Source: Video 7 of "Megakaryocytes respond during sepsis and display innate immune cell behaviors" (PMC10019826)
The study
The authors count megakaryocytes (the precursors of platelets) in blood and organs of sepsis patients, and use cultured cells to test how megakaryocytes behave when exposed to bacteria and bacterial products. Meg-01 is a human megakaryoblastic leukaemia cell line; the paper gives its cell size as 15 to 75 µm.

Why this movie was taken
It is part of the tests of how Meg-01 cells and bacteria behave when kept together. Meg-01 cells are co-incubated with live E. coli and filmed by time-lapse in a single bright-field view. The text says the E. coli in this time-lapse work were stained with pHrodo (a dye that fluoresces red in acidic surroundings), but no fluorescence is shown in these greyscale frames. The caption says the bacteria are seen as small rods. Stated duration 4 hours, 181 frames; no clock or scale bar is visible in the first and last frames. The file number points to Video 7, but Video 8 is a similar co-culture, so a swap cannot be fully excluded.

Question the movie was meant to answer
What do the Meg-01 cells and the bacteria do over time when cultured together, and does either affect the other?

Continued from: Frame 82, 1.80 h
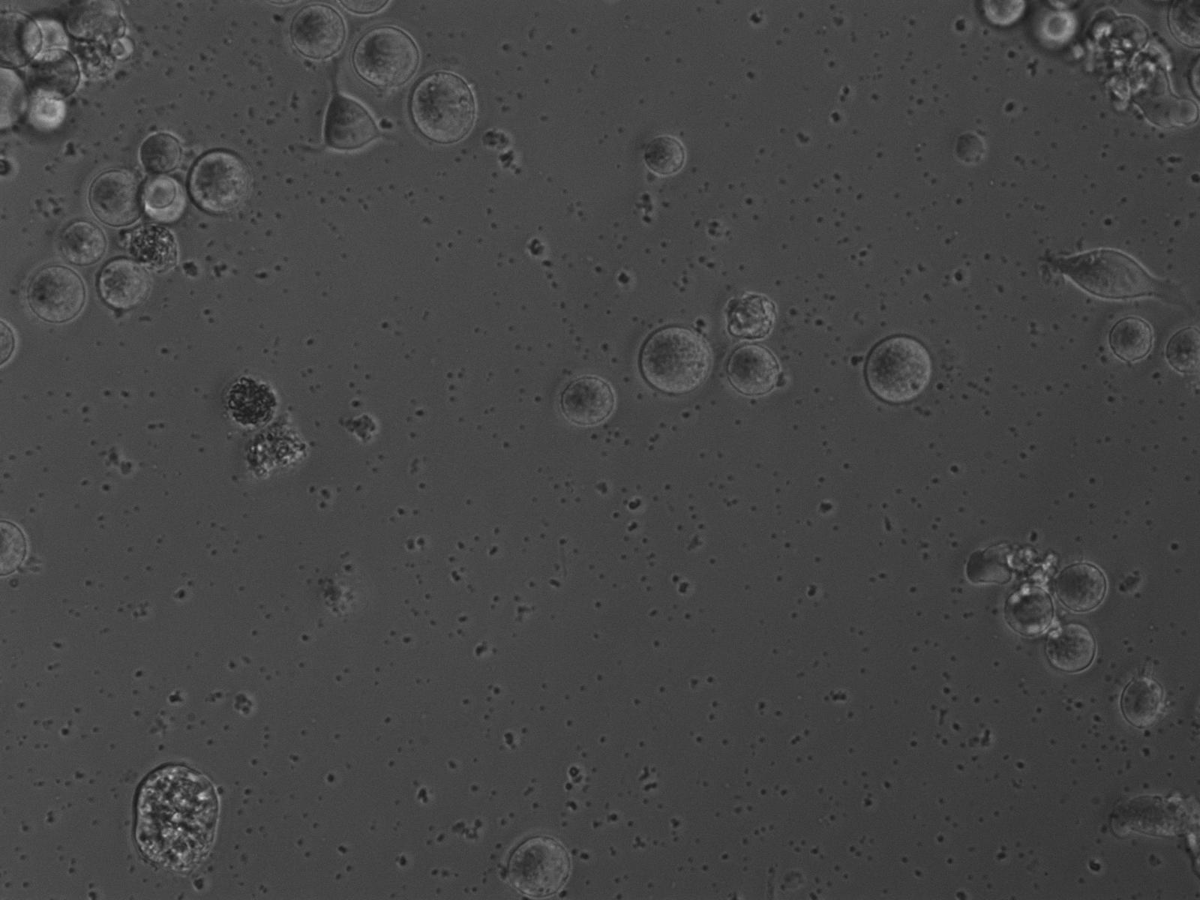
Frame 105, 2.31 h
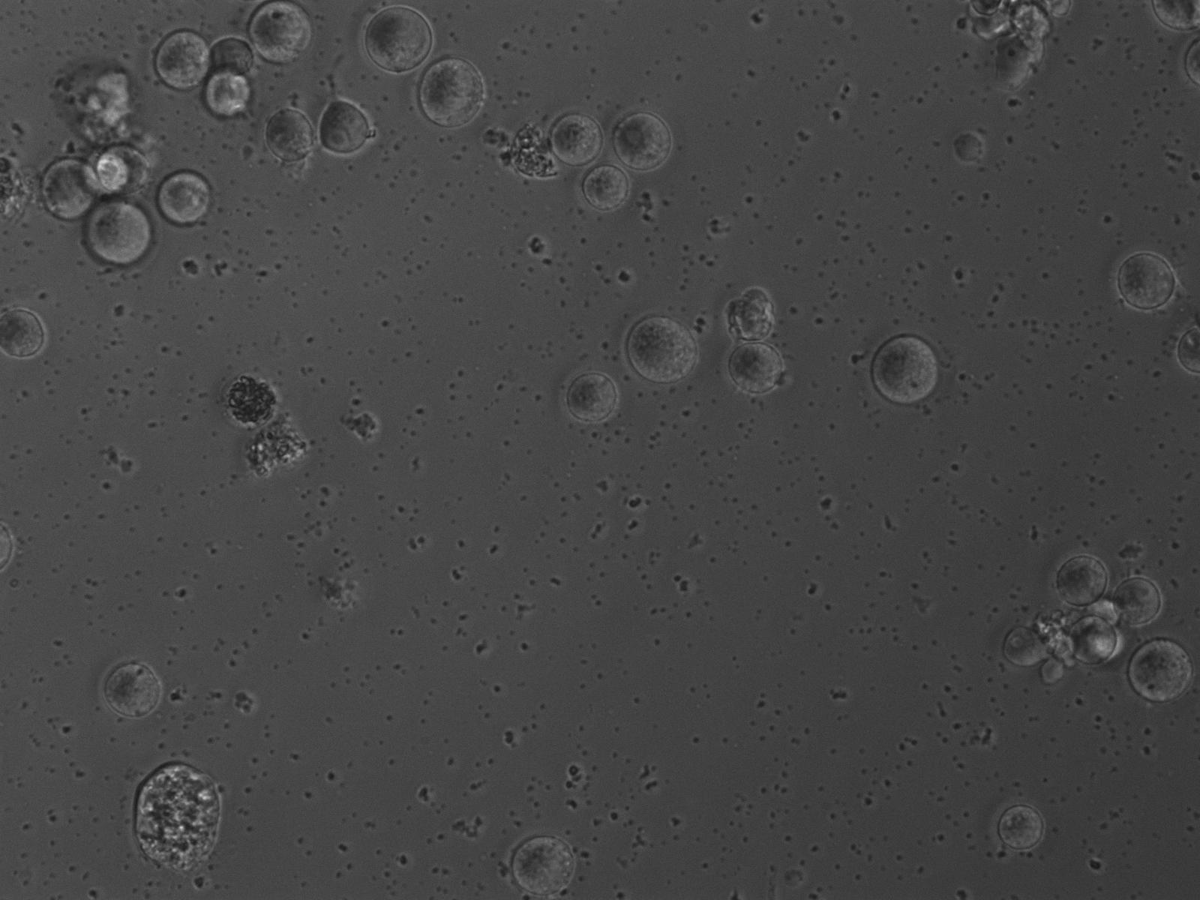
The two spread Meg-01 cells are drawing in, but only one gives up its extensions. The spindle at the right shortens by about 2.0 h, broadens into an oval trailing a fine thread, and is nearly round by 2.13 h. Actomyosin contraction with loss of adhesions would explain this, though rounding for mitosis is possible. The wedge cell loses its lower corners and rounds up almost in place as a tapered drifter arrives beside it, yet keeps a thin process nearly a cell width long on its upper side, probably a tether. As its corner process shortens, the dark particle comes to lie against the cell body from about 2.04 h and stays at the surface, so it is bound but not engulfed. No platelet-like beads appear.

The aggregate of eight splits into two groups, yet each largely stays together; one carries its dark granular member with three smooth cells for many cell widths. I called those contacts weak, but some are durable, perhaps through adhesion molecules or sticky material from the damaged cell. A fresh clump of round and granular cells arrives at the upper left by about 2.1 h.

The crumpled central cell grows a rounded bulge, consistent with blebbing, while its smooth neighbour stays intact. Resolved floor specks reach about 640, still scattered and without clusters, so continued settling is likelier than growth; uptake remains unproven.

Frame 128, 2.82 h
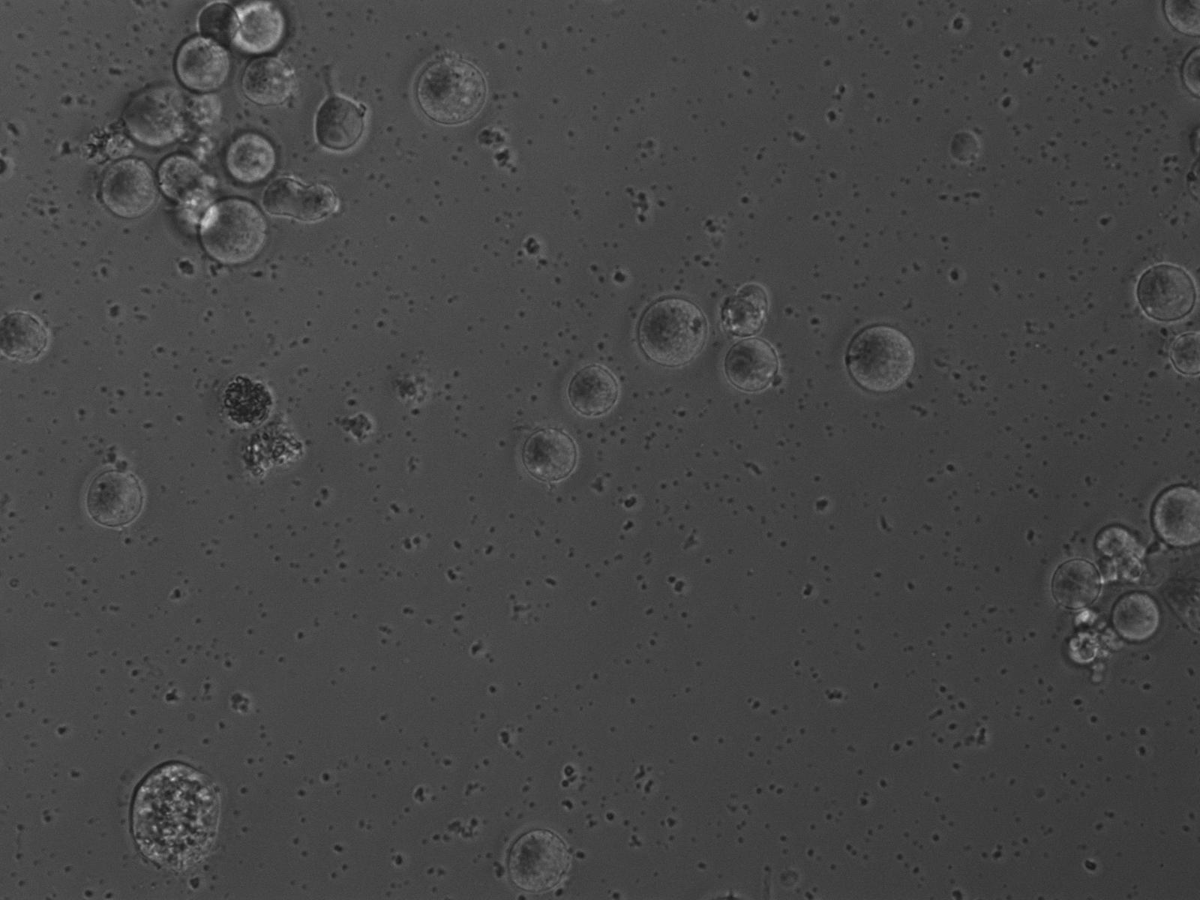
The upper-left aggregate is growing again, chiefly because the newly arrived clump merges with the resident cells; the group carrying the dark granular member instead leaves over the upper edge by about 2.6 h. Last note's tapered drifter changes shape within minutes: it extends a ragged tail by 2.49 h, flattens, turns sideways and ends beside the aggregate as two lobes with a narrow waist and a small terminal bleb. Amoeboid crawling driven by cortical contraction is likely; division or damage is possible. Granular debris lodges among the aggregated cells, so dead-cell material may help join them.

The wedge cell stays put, and its thin process persists throughout. Its dark particle shifts along the edge but is neither released nor taken inside.

A round drifter stops near the ghost of the lysed cell at 2.42 h, turns angular, and by 2.60 h puts out ragged projections, one of which reaches the remains. Within minutes the remains, in place for over two hours, come loose and drift off, and the cell rounds up and moves on. Pulling by the cell or flow could have freed them; no engulfment shows.

At the lower right, more bright lobes and a small granular body appear, consistent with continuing death beside intact cells. Settled specks neither multiply obviously nor collect on cells, so growth and uptake remain unproven.

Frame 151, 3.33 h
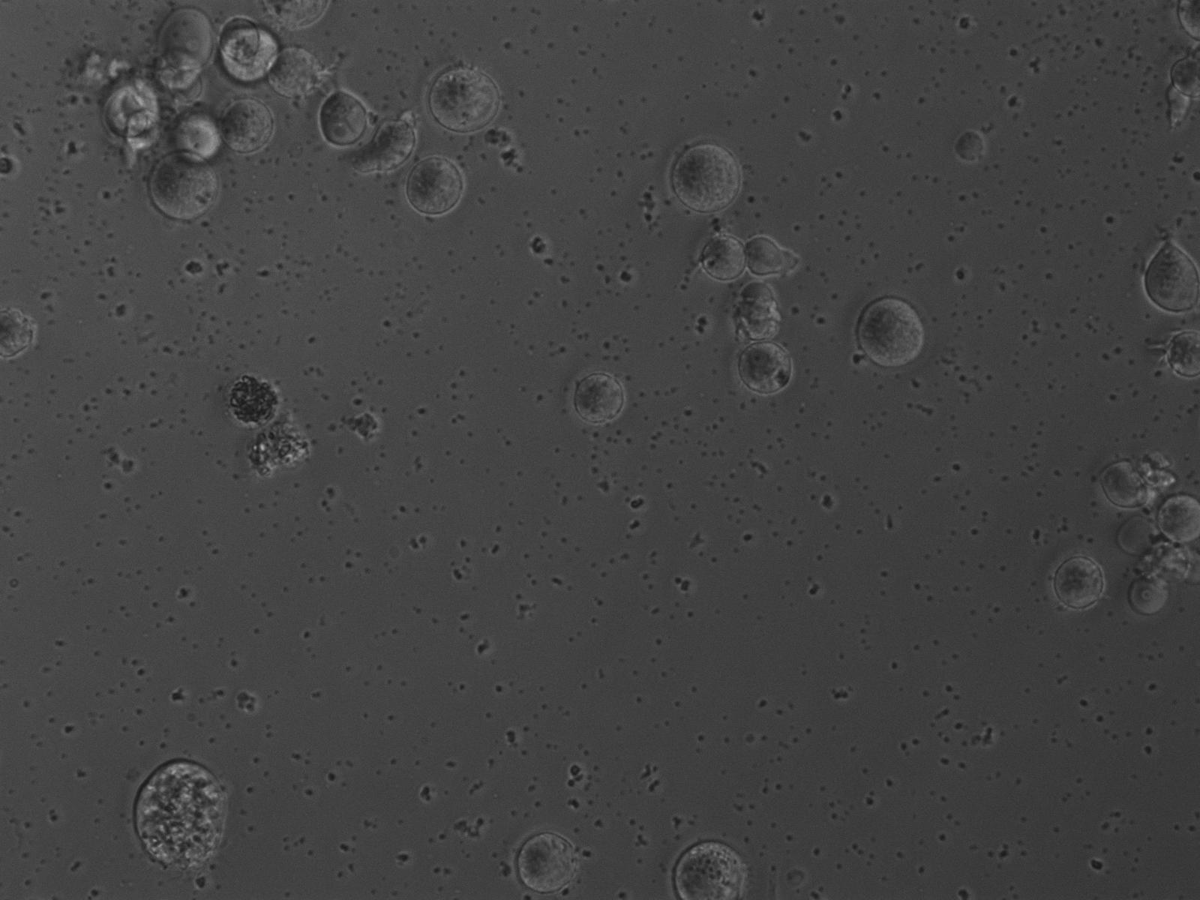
Some Meg-01 cells keep remodelling while flow carries others. The two-lobed cell leaves the aggregate, shortens, bends and then lengthens repeatedly as it moves to the wedge cell, ending as an elongated body with a tail. Its waist vanished without separation, weakening my division reading and favouring amoeboid crawling. A smooth cell sweeps steadily past the dark granular pair towards it, and the loosened remains of the lysed cell drift out over the upper edge, so both are probably passive.

Near the centre, the cell that had touched those remains becomes ragged and lobed from about 2.93 h, rounds up with a small polar bleb by 3.13 h, elongates at 3.20 h, becomes a dumbbell at 3.22 h and two touching bodies by 3.24 h. It can be followed through every step, so no second cell arrives. Each body is about four fifths of its former diameter, as expected if one volume is shared between two. Cytokinesis would fit, but so quick a constriction after violent blebbing also suits cortical contraction. The bodies join their neighbours in a chain.

At the right edge, the former spindle, now round, grows a tuft from about 2.9 h and is drawn into a teardrop by 3.33 h, consistent with a tether or process. Bright lobes persist at the lower right beside intact cells. Settled specks show no clear multiplication or gathering; uptake remains unproven.

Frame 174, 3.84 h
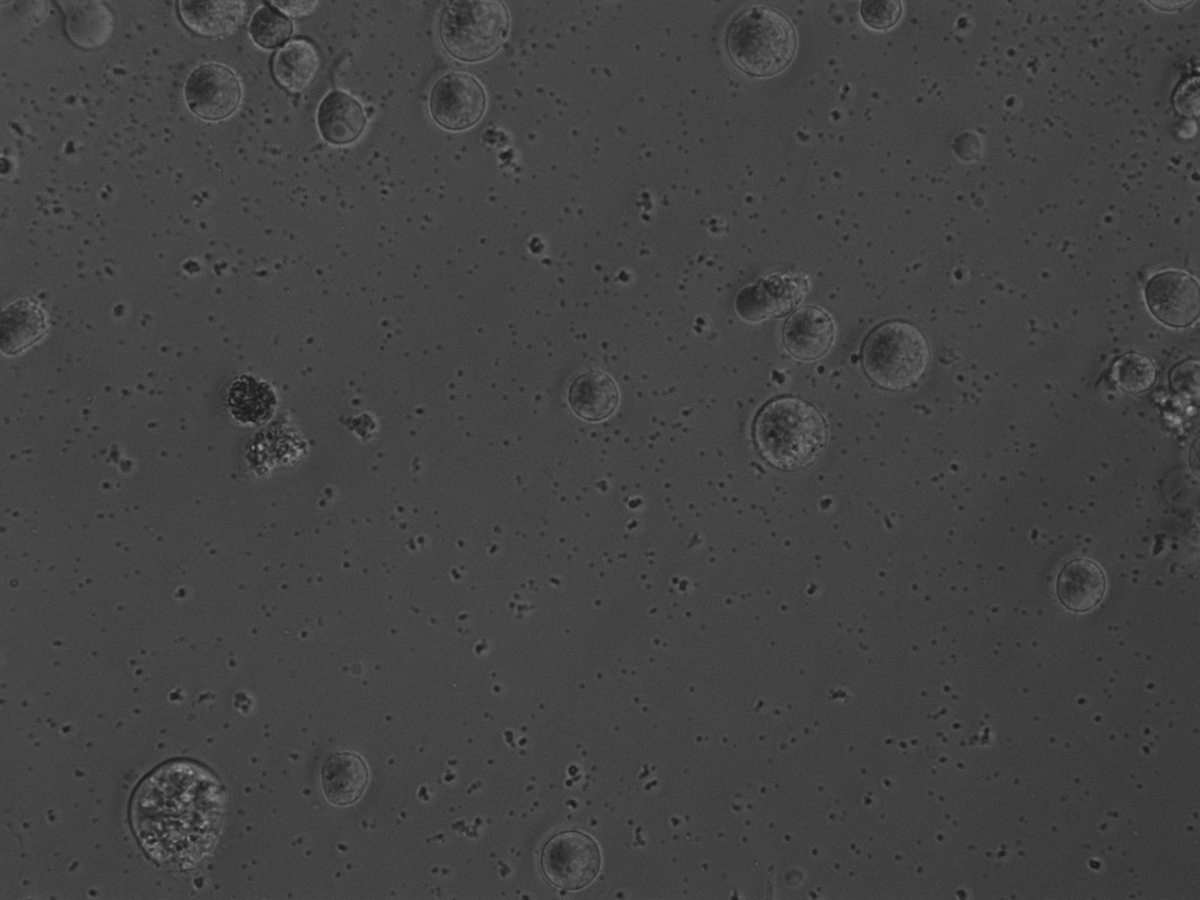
Most shape changes here are local, while passive transport still rearranges the Meg-01 population. The upper-left aggregate clears most of the view, yet the wedge cell stays in place with its thin process and surface particle, supporting a tether. Its elongated neighbour slips past the large cell beside it and is lost at the edge.

The central chain breaks unevenly. The two small touching bodies leave together by 3.42 h; one shrinks against the other by 3.53 h, and by 3.60 h a single round cell of about the original size remains. At 3.73 h it draws out again into a neck and lobe. The division was therefore not completed. Cleavage furrows can regress in megakaryoblasts (PMC3021501), but constriction and reversal within about 20 minutes favour amoeboid contraction; a DNA stain would decide.

The crumpled central cell turns oblique, its smooth lobe beside a granular one, consistent with blebbing or damage. Its smooth neighbour slides off a dark floor particle it had touched and partly covered since about 1.6 h, leaving it behind, so that contact was not uptake. A large cell from the lower edge travels about six cell widths and slows near them.

The right-edge teardrop cell loses its point by 3.42 h, so that extension was reversible. The dark granular pair and large granular cell barely change. Settled specks neither multiply obviously nor gather on cells; uptake and bacterial killing remain unproven.

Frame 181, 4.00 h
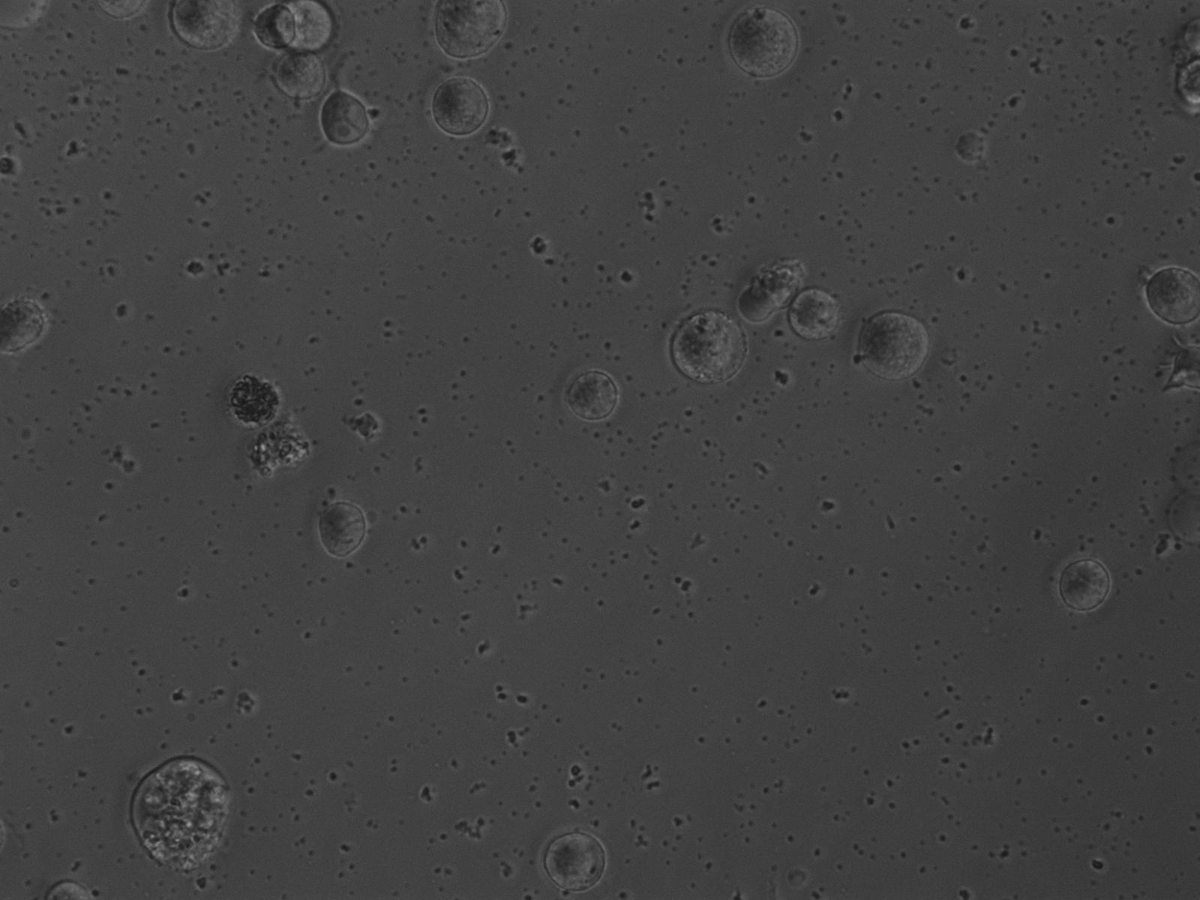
By 4 hours much of the Meg-01 population still looks intact, with loose cells drifting among anchored ones. The large drifter near the centre keeps sliding for about one and a half cell widths, then stops by 3.96 h beside the crumpled, two-lobed cell. A small round cell travels about four and a half widths the same way, becoming oval with a slight tip.

The wedge cell stays put and still bears its thin process, briefly hidden by a neighbour, so that process may still tether it. The dark particle remains at its surface, bound for about two hours without being engulfed. A large cell near the centre again rests against a second particle and becomes cornered there, but that particle is fixed to the floor and has stayed in place whenever the cell moved off, so the corner suggests anchorage near it, not capture.

At the right edge, one small cell changes between round, frilled and sharply angular outlines within minutes; rapid ruffling, rolling or damage could explain this.

The settled specks keep their pattern, without obvious multiplication or gathering. Some cells died and others remodelled, but nothing here shows that bacteria caused either, or that Meg-01 cells engulfed or killed them.

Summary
Meg-01 cells are suspension-adapted megakaryoblast-like cells, so weak, patchy adhesion decides which of them stay put. From 0 to about 0.6 h, fluid movement carries round, smooth cells across the view while tethered ones remain; contacts between cells repeatedly form and break. Some cells bear spikes, blebs or debris from the start. By 0.58 h at least two cells are breaking up, and blebbing or lysis continues sporadically beside intact cells. Small particles, probably including E. coli, settle from about 0.6 h: roughly 200 are resolved on the floor at 0.84 h, 390 at 1.29 h, 640 at 2.31 h and 730 near the end. Between about 1.0 and 2.2 h, a wedge and a spindle cell spread and then draw in, probably through actomyosin contraction; the wedge cell keeps a thin process to 4.00 h. Several cells put out short-lived arms or pinch into two bodies, and the one followed longest becomes single again. Loose aggregates split, are replaced by newcomers and mostly leave the view by about 3.8 h. At 4.00 h the remaining population is mostly round and outwardly intact. Cell number in view reflects drift as well as survival.

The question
The movie answers this only partly. It shows what the Meg-01 cells do: they drift, tether, extend arms, reversibly change shape, aggregate and occasionally die. It does not show that bacteria cause any of this, because there is no bacteria-free control and some damaged cells are present at 0.00 h. The presumed bacteria increase early and then level off. About 85% of those settled at 1.29 h are still in place near 4 h, new ones arrive at scattered positions, and none grows into a colony, so settling explains the rise better than division. In the paper's companion co-culture movie, labelled bacteria do build dense masses, some against cells; the authors describe multiplication and clusters here too, but this view does not show them clearly. Direct contact is rare: one process meets a dark particle at about 1.5 h, and the cell holds it at its surface from about 2.0 h to the end without engulfing it. Rod shape is mostly unresolved, so identity remains uncertain. Without the pHrodo signal, uptake and killing cannot be judged.

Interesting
1. The settled particles do not visibly form colonies for about three hours. I am confident of this, but not of the cause: growth arrest by antibiotics, staining or host products, growth out of the focal plane, or particles that are not bacteria. Bacteria-only wells, colony counts and a viability stain would separate these.

2. One cell near the centre pinches into two bodies at 3.22 to 3.24 h and is a single round cell again by 3.60 h. The reversal is clear. Furrow regression occurs in megakaryoblasts (PMC3021501) and would raise ploidy, but the speed and the preceding blebbing favour cortical contraction. Live DNA and myosin imaging would decide, with and without bacteria or lipopolysaccharide.

3. The very large granular cell stays in place and rounds from a box shape; its projected area is steady until about 2.4 h, then grows by about an eighth as its granules lose contrast. Focus may soften the granules. Slow swelling of a dying cell or remodelling of a vacuolated one would fit. Viability, lysosome and DNA-content dyes would distinguish degeneration from a living, perhaps polyploid, cell.

